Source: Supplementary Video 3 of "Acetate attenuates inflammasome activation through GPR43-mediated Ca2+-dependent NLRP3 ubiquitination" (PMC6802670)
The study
The authors treat cultured mouse macrophages with acetate, a short-chain fatty acid, and test whether and how it affects the NLRP3 inflammasome, a protein complex that drives IL-1β release.

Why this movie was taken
It is one of four videos accompanying the cytosolic calcium measurements. Mouse peritoneal macrophages were primed with LPS (100 ng/ml, 3 h) and loaded with Fluo 4-AM (green, brighter when cytosolic calcium rises). They were then treated with or without acetate (20 mM, 30 min) and with or without 2-APB (50 µM, 15 min), which the authors use to inhibit the IP3 receptor, and stimulated with nigericin (20 µM), an inflammasome activator. The caption and frames do not say which treatment combination this video shows, or when nigericin was added. Single field, wide-field inverted fluorescence microscope (excitation 485 nm, emission 520 nm). Frame interval, duration and scale are not given.

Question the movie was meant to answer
Does cytosolic calcium change in these macrophages around nigericin stimulation, and if so when, in which cells and by how much?

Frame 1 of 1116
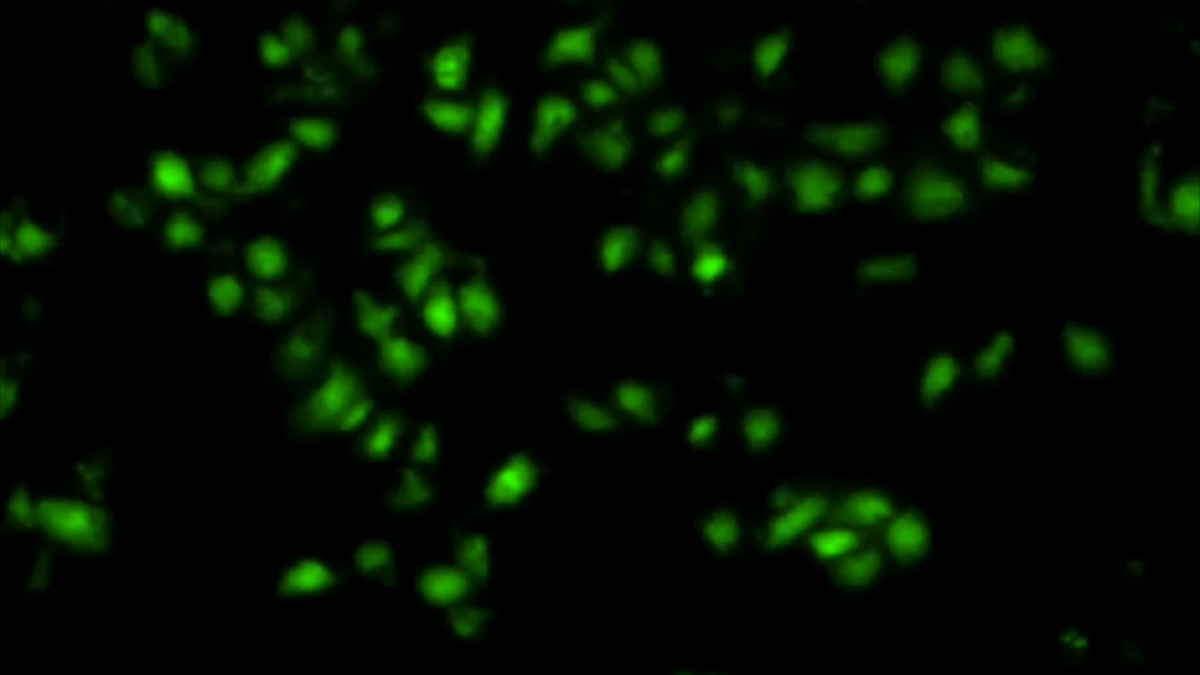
These LPS-primed peritoneal macrophages have probably already built up NLRP3 and pro-IL-1β, and now need a second signal to assemble the inflammasome. Nigericin supplies it: this ionophore swaps potassium for protons, and the resulting potassium loss is the best-established trigger for NLRP3. Calcium's part is more debated. Macrophages normally hold cytosolic calcium near 100 nM by pumping it into the ER and out across the plasma membrane; IP3 receptors can release the ER store, and its emptying opens store-operated entry channels. The experiment asks whether nigericin disturbs that balance and whether acetate changes the response. 2-APB is meant to block the IP3 receptor, though it also affects store-operated entry and TRP channels.

At the start the macrophages are attached, some rounded, others spread or elongated, singly or in loose clusters. They have taken up Fluo-4 and cleaved it to the form they retain, so most cell bodies glow with a moderate, fairly diffuse signal, as expected if their membranes are intact. A few cells are much brighter than their neighbours. Because Fluo-4 is not ratiometric, that could mean higher calcium, more dye or a thicker cell, so each cell's own later change is the useful measure. One frame cannot show whether calcium is steady or whether nigericin is already present.

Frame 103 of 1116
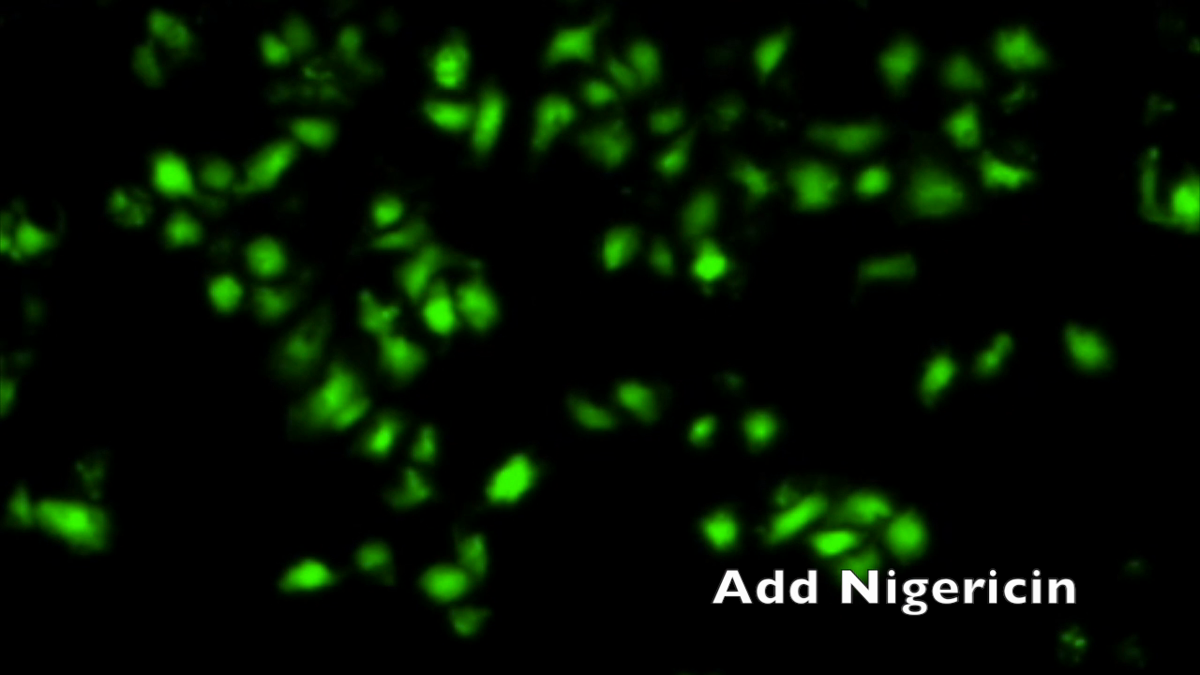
Nearly all these macrophages begin a small rise in Fluo-4 signal within about 20 frames of nigericin, probably the first change in cytosolic calcium. The movie's captions identify them as LPS-primed cells given both acetate and 2-APB, and bring in the nigericin label at about frames 82–89. Before that, Fluo-4 creeps up by only a few percent, with no spikes or spreading waves, so pumping and leak appear balanced under the two drugs, and bleaching is too weak to see.

By frame 103 the typical cell is about 20% brighter. A few gain much more, including a bright elongated cell and a rounded cell beside the lower cluster, and even the dim elongated cell above that cluster gains a little. If this is calcium, 2-APB has not abolished the earliest response; entry across the plasma membrane or incompletely blocked store release could supply it. Outlines and small debris also sharpen, so focus shifted during addition. Refocusing mainly redistributes light, however, whereas total light across the field rises by about a fifth, so it is unlikely to explain the whole gain. The cells keep their shapes, with no visible sign of lysis.

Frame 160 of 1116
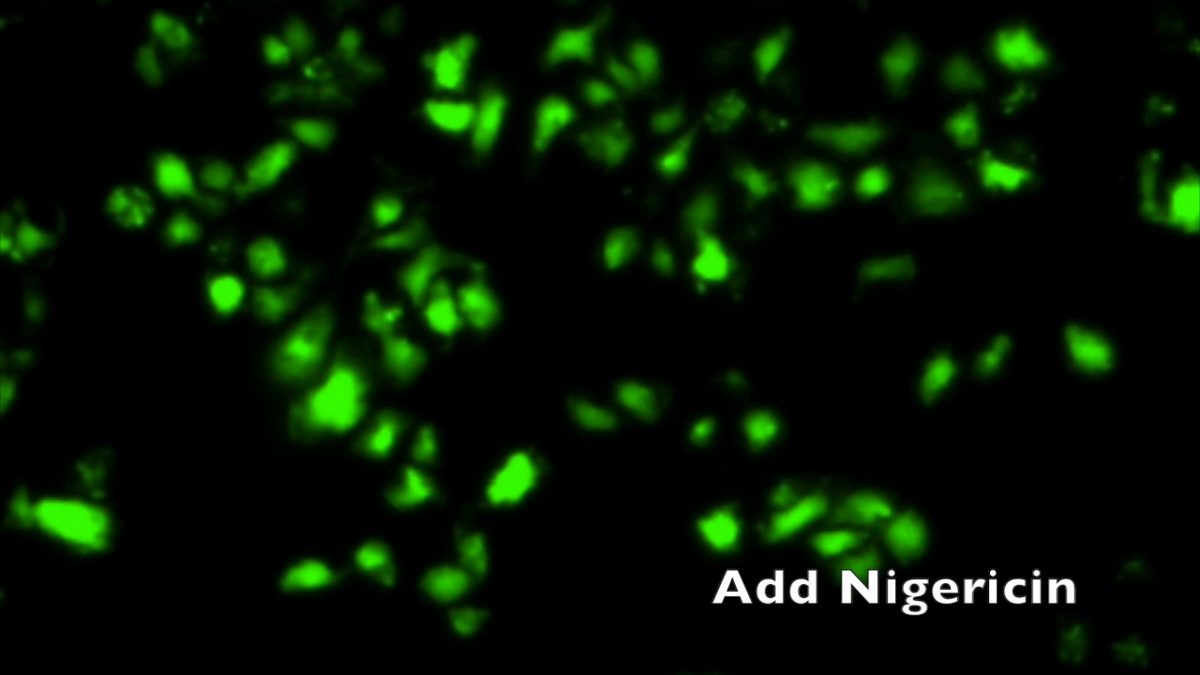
The macrophages now split into two response types. In about 15 cells calcium climbs early and stays high, while in most of the others a small first gain partly subsides. That gain peaks near frames 113–121, about 28% above the start, and falls to about 15% near frame 145, nearly together across the field. It could be a brief calcium transient, with the pumps catching up. A disturbance from adding the drug is also possible, because two companion videos flicker in signal at addition.

The sustained responders are clearer. The rounded cell standing apart, the large cell at the field's edge, a bright elongated cell and the rounded cell beside the lower cluster start by about frames 100–120 and then stay bright. The dim elongated cell climbs gradually to three times its start, and the large spread cell touching it rises from addition, then accelerates around frames 141–151. Neighbours on either side of these cells lag behind, which a focus shift cannot explain.

This suggests sustained entry or slowed clearance in the early group rather than repetitive store release. Nigericin's disruption of potassium and proton gradients could promote either, but the route is a guess. The brightest cells approach saturation, hiding their full rise. None empties of dye.

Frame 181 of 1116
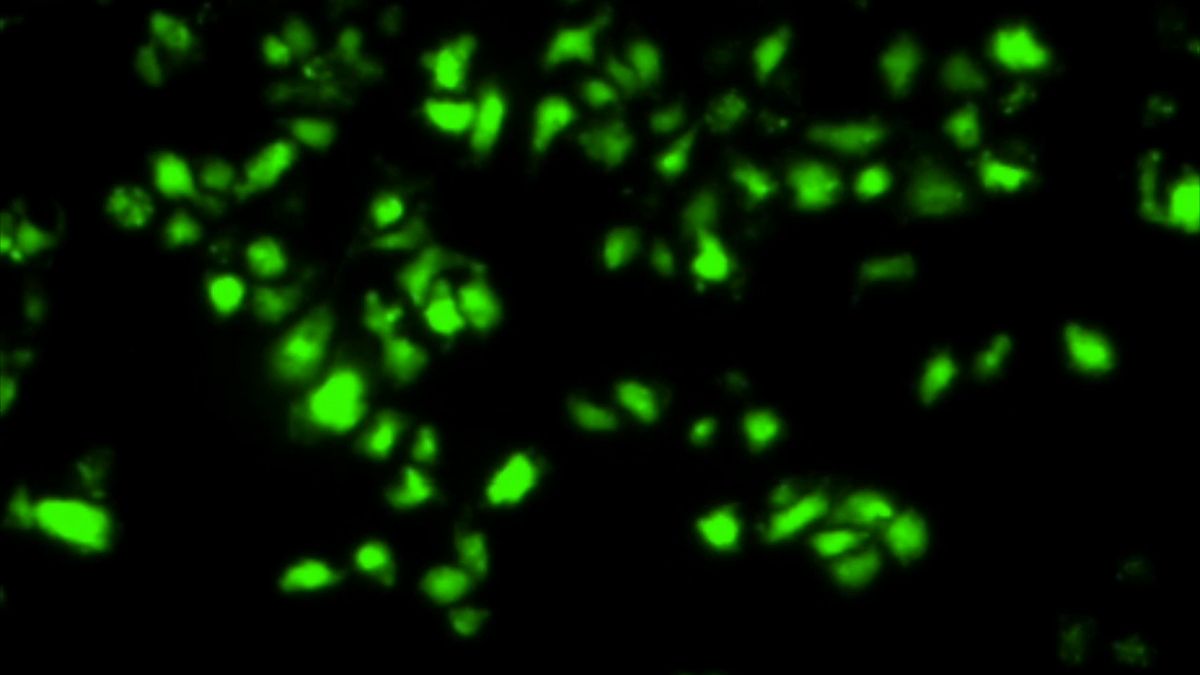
Most macrophages now begin the main calcium rise, joining the early responders. Over these 20 frames about 65 of 75 readable cells gain more than 5%, and the typical cell goes from 1.3 to 1.5 times its starting signal. The central cluster, the pair in the middle of the field and the lower cluster all gain, although none jumps as abruptly as the large spread cell did. The lower cluster's lowermost cell comes into view only as the caption fades, so its change cannot be judged.

The early responders instead plateau: the rounded cell, the large cell at the field's edge and the spread cell barely change, while the elongated cell touching the spread one is still climbing. Their plateau suggests that entry or leak roughly matches the pumps, although near-saturation could hide a slow climb.

A small first gain followed by a larger sustained rise resembles the two-phase calcium response of ATP-treated macrophages, where the second phase needs potassium efflux and reflects entry across the plasma membrane (PMC5399176). Whether nigericin acts the same way here is a guess. Nearby cells rise no more in step than distant ones, so there is no sign of a signal passing from cell to cell. No cell empties of dye.

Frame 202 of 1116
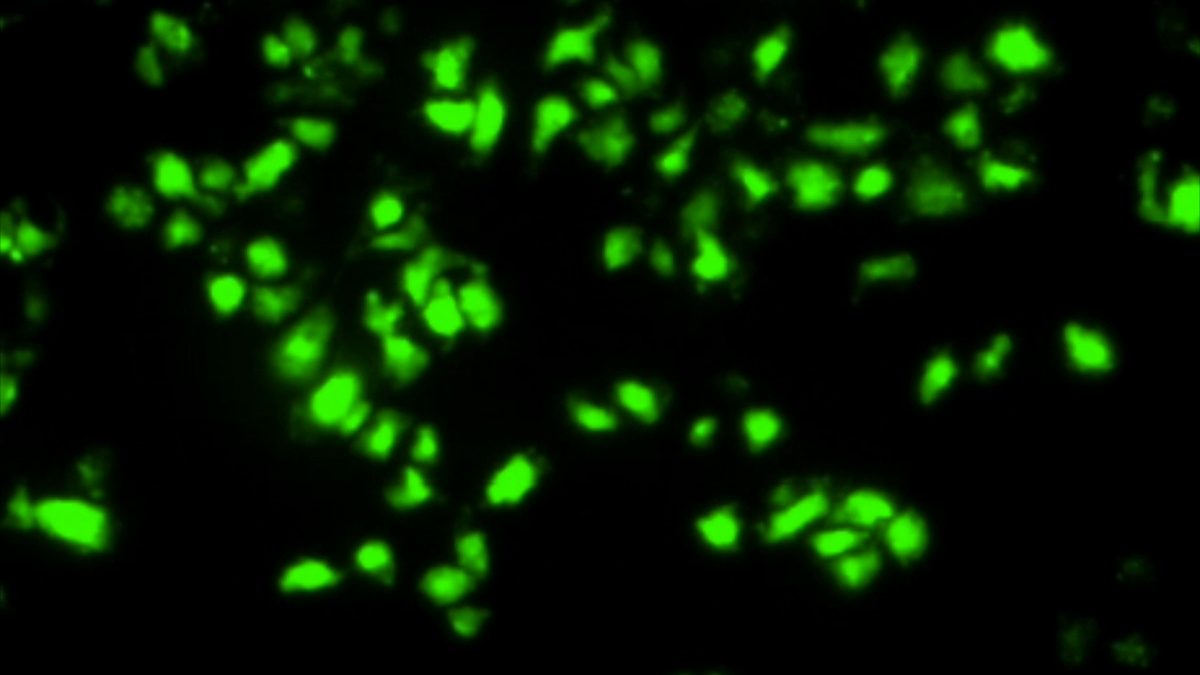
The main calcium rise spreads through nearly the whole population of macrophages. Between frames 181 and 202 about 69 of 80 cells gain more than 5%, and the typical cell reaches nearly 1.9 times its start, with almost nine in ten above 1.5 times. Both of the adjoining cells in the middle of the field brighten strongly, one from about 1.6 to 2.7 and its partner from about 1.8 to 2.4. The central and lower clusters rise too. Sustained entry or slowed clearance is therefore now common, with each cell differing in onset and steepness.

The large spread cell runs the other way. Its signal slips by about 5%, and a gap opens between its bright body and a smaller, dimmer lobe, probably a neighbour its glare had hidden. Its pumps may have begun to outpace entry, but rounding up or a focus shift could also expose the lobe. The rounded and edge responders stay bright. Some speckled cells look smoother, hinting at a slight focus change, but that is unlikely to produce gains this large and unequal. No responder empties of dye, so gross lysis is not evident.

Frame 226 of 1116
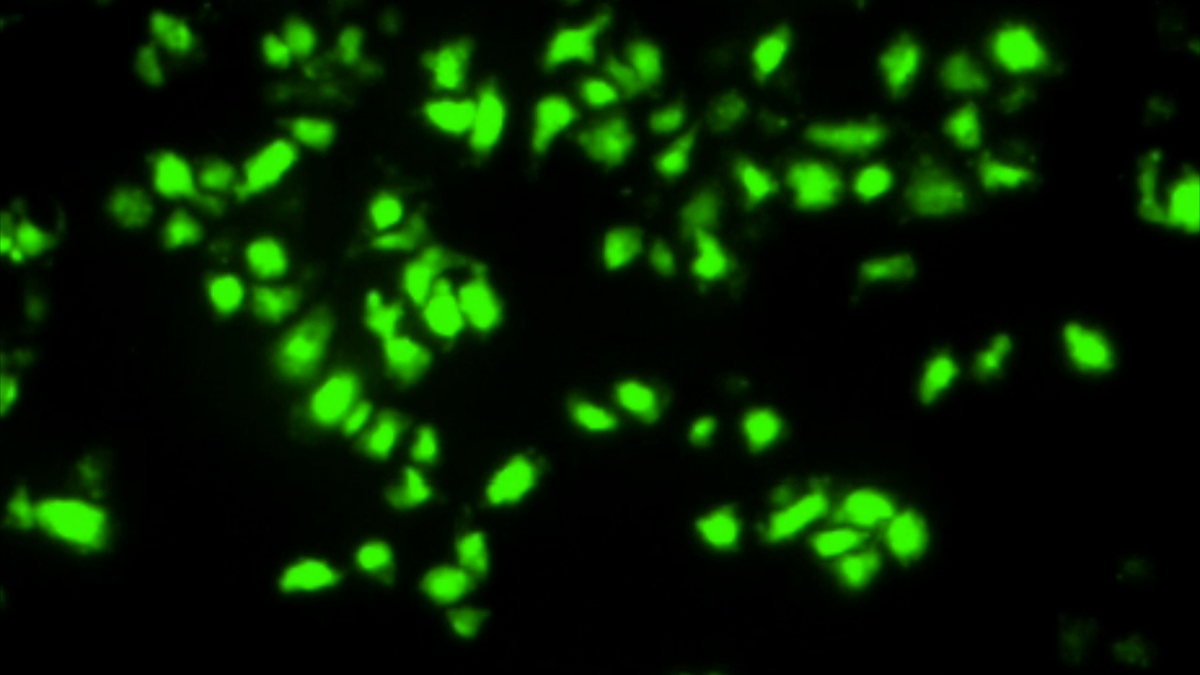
The population-wide calcium rise continues: about 63 of 80 macrophages gain more than 5% and the typical cell passes twice its starting signal. In the tight central cluster, a patchy cell becomes brighter and more uniform, its neighbours on both sides gain, and the lower cluster rises with them. About a quarter of all cells now sit near saturation over much of their area, including the middle cell of the central cluster, so the true size of the rise is increasingly hidden. The differences in timing fit each cell reaching its own balance of entry, leak and pumping as nigericin's ionic disturbance builds, but do not identify the calcium source.

A handful of the first responders now fall. The large spread cell continues to draw back from the small lobe beside it, and two other early cells lose more than 10%, whereas the rounded and edge responders fade only slightly. That may be partial calcium recovery or early dye loss. A very faint haze appears between cells, which glare from brightening neighbours could explain. No cell abruptly loses its dye, so gross lysis is not evident.

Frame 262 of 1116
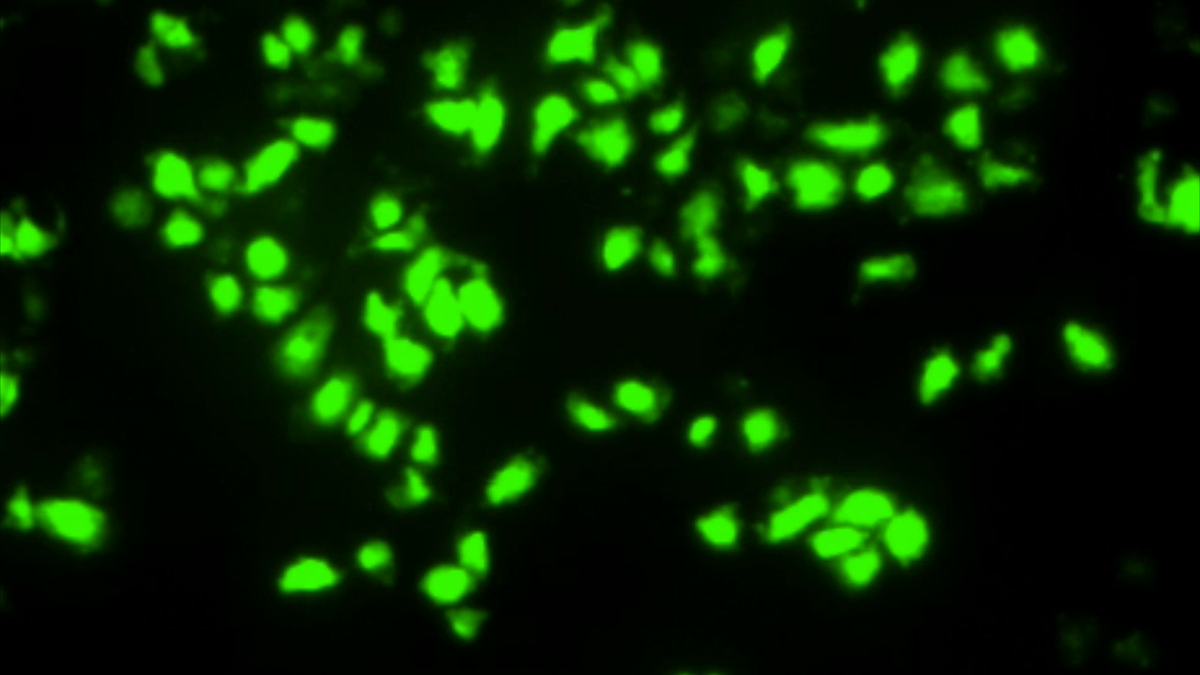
Most macrophages are still raising calcium, while the first responders turn downward. About 53 of 80 cells gain more than 5%, and the typical cell reaches 2.4 times its starting signal. The central cluster fills in, its lower cell and left-hand members becoming more uniformly bright by about frame 244, and the lower cluster gains about 10%. About 13 cells fall, nearly all of them early responders: the large spread cell becomes smaller and dimmer, the rounded cell slips by several percent, and the lowest cell of the small group right of the central cluster loses almost a fifth.

Opposite changes in nearby cells argue against focus drift or bleaching as the sole cause. The order matters as well: cells that rose first are falling first, as expected if each runs its own rise and recovery. Slow dye loss through export or a leaky membrane, starting at a similar delay after the calcium rise, would look the same. The haze between cells more than doubles, though from a very low level; brighter neighbours or dye outside the cells could supply it. No cell abruptly empties, so gross lysis is still not evident.

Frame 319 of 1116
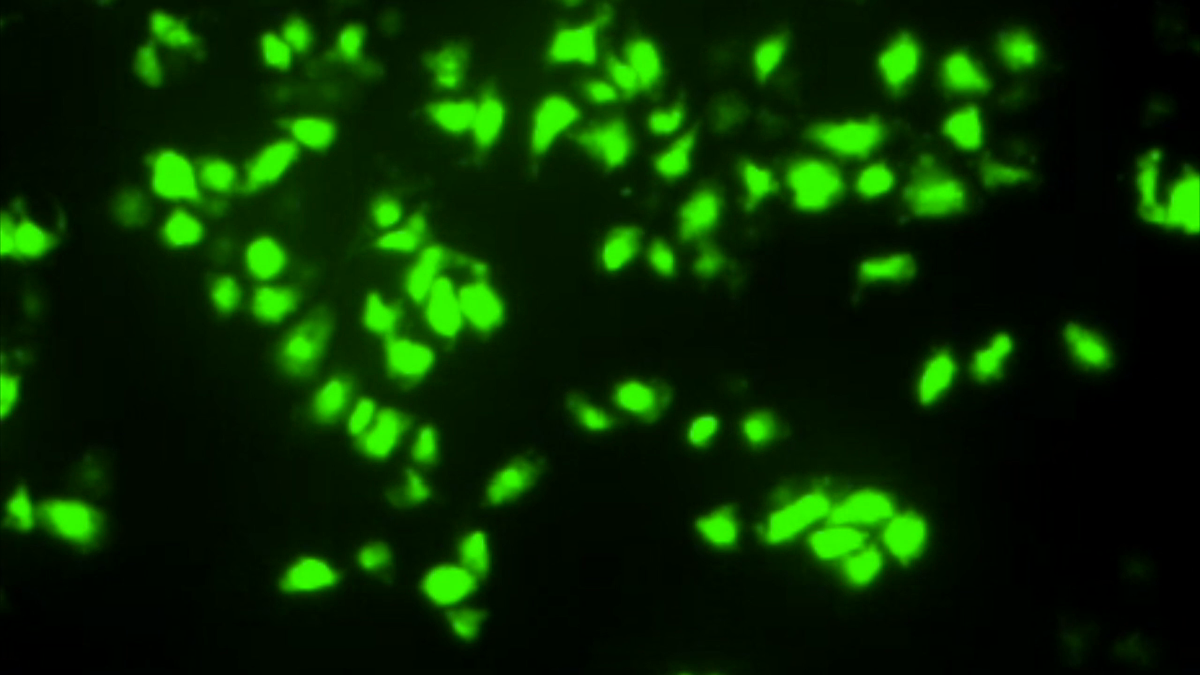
The macrophages reach the turning point of their response: the typical cell is level at about 2.4 times its starting signal, with roughly 34 of 80 still gaining and 25 falling. In the small group right of the central cluster, the lowest cell fades steadily, to below its starting signal, while the cell touching it gains. One of the two adjoining cells in the middle of the field also dims until mainly a small bright core remains, and an isolated cell beyond that pair weakens. Meanwhile a two-lobed cell far to the right brightens, as does a flattened cell just above the central cluster. Most of the lower cluster stays near saturation. No synchronized wave of calcium links these changes.

The fading cells may be restoring low calcium, but dye loss now deserves more weight, because a cell below its own starting signal would need calcium below rest or less dye. The haze between cells roughly doubles even as many dim, so scatter explains it less well than before; Fluo-4 exported or leaking into calcium-rich medium would fluoresce there. Gasdermin D pores can follow inflammasome activation in other macrophages and let proteins as large as GFP escape (PMC5682879), but these gradual losses do not demonstrate them, and no cell abruptly empties.

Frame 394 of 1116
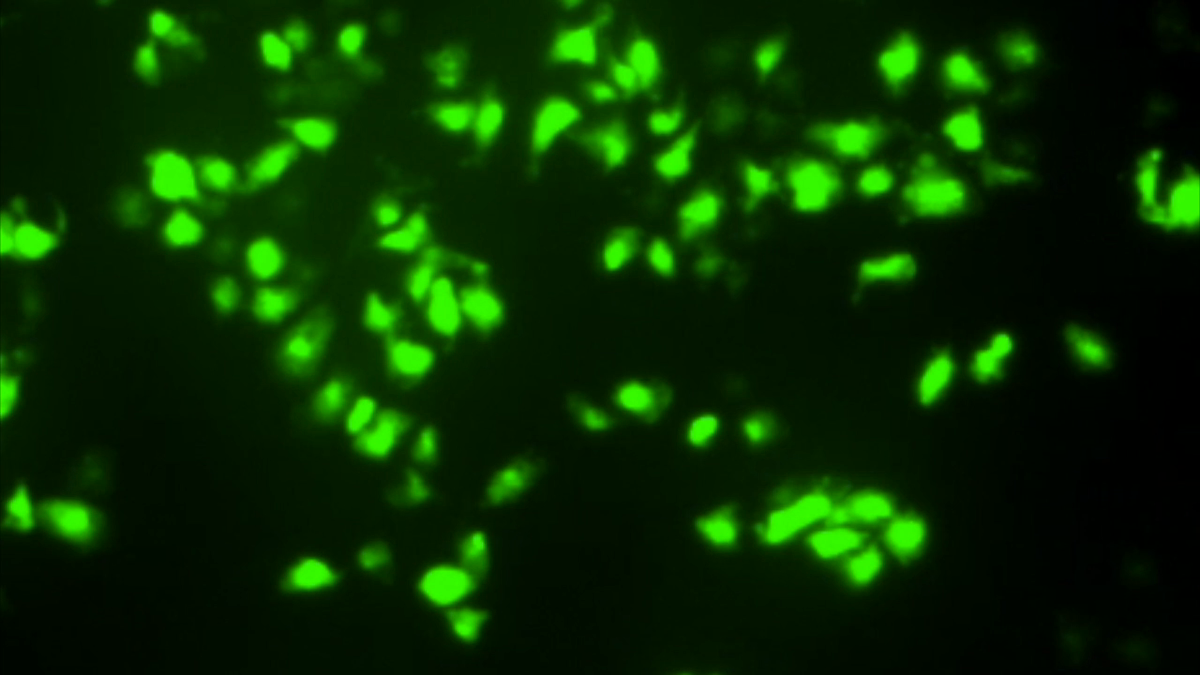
The balance in these macrophages tips from gain to slow loss of Fluo-4 signal, including in cells that had stayed bright until now: about 50 of 80 fall more than 5% and only six rise. In the central cluster, the elongated upper cell fades steadily and its right-hand member shrinks back from saturation, while the cell between them stays near saturation. In the lower cluster, the upper right cell dims and dark gaps open between neighbours. The upper member of the group below the central cluster also fades, but the large cell it touches stays bright. Against this trend, the patchy cell in the upper right group becomes more uniformly bright, so late gains have not stopped.

A few early responders are now below their own starting signal, which calcium recovery alone would not readily produce. Bleaching fits poorly as the main cause, because signal did not decline under the same recording before nigericin and the cells start to fade at very different times. The haze between cells rises by a further third to three quarters while most cells dim, which favours Fluo-4 leaving some cells, with falling calcium alongside. Fading takes tens of frames rather than happening suddenly, so lysis remains undemonstrated.

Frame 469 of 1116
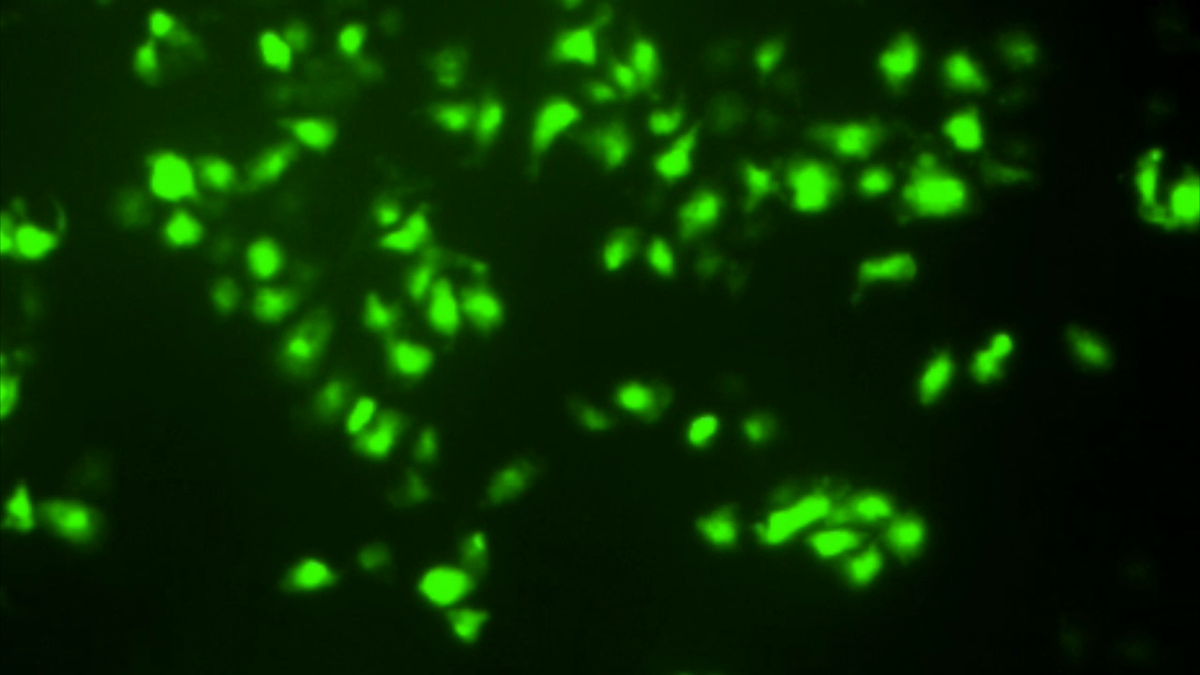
The macrophages now share one direction but not one pace: about 69 of 80 lose more than 5% of their Fluo-4 signal, none gains that much, and no new responder stands out. In the central cluster, the right-hand and lower cells lose brightness at their margins, the left-hand cell fades, and the cell in the middle, long near saturation, begins to shrink back too. Dark gaps widen in the lower cluster, and the small isolated cell above it dims. The patchy cell in the upper right group still gains slightly, and the large cell below the central cluster loses only a little, though saturation could hide more.

Across the population, cells that rose early began to fade early, and their late-rising neighbours are only now turning. That order is better explained by each cell's own calcium recovery or dye loss than by bleaching, which should act on all cells together. The haze between cells still rises, though more slowly, while the cells dim, which keeps dye leakage or export plausible. Cells keep their positions and outlines and none empties suddenly, so lysis is still not shown.

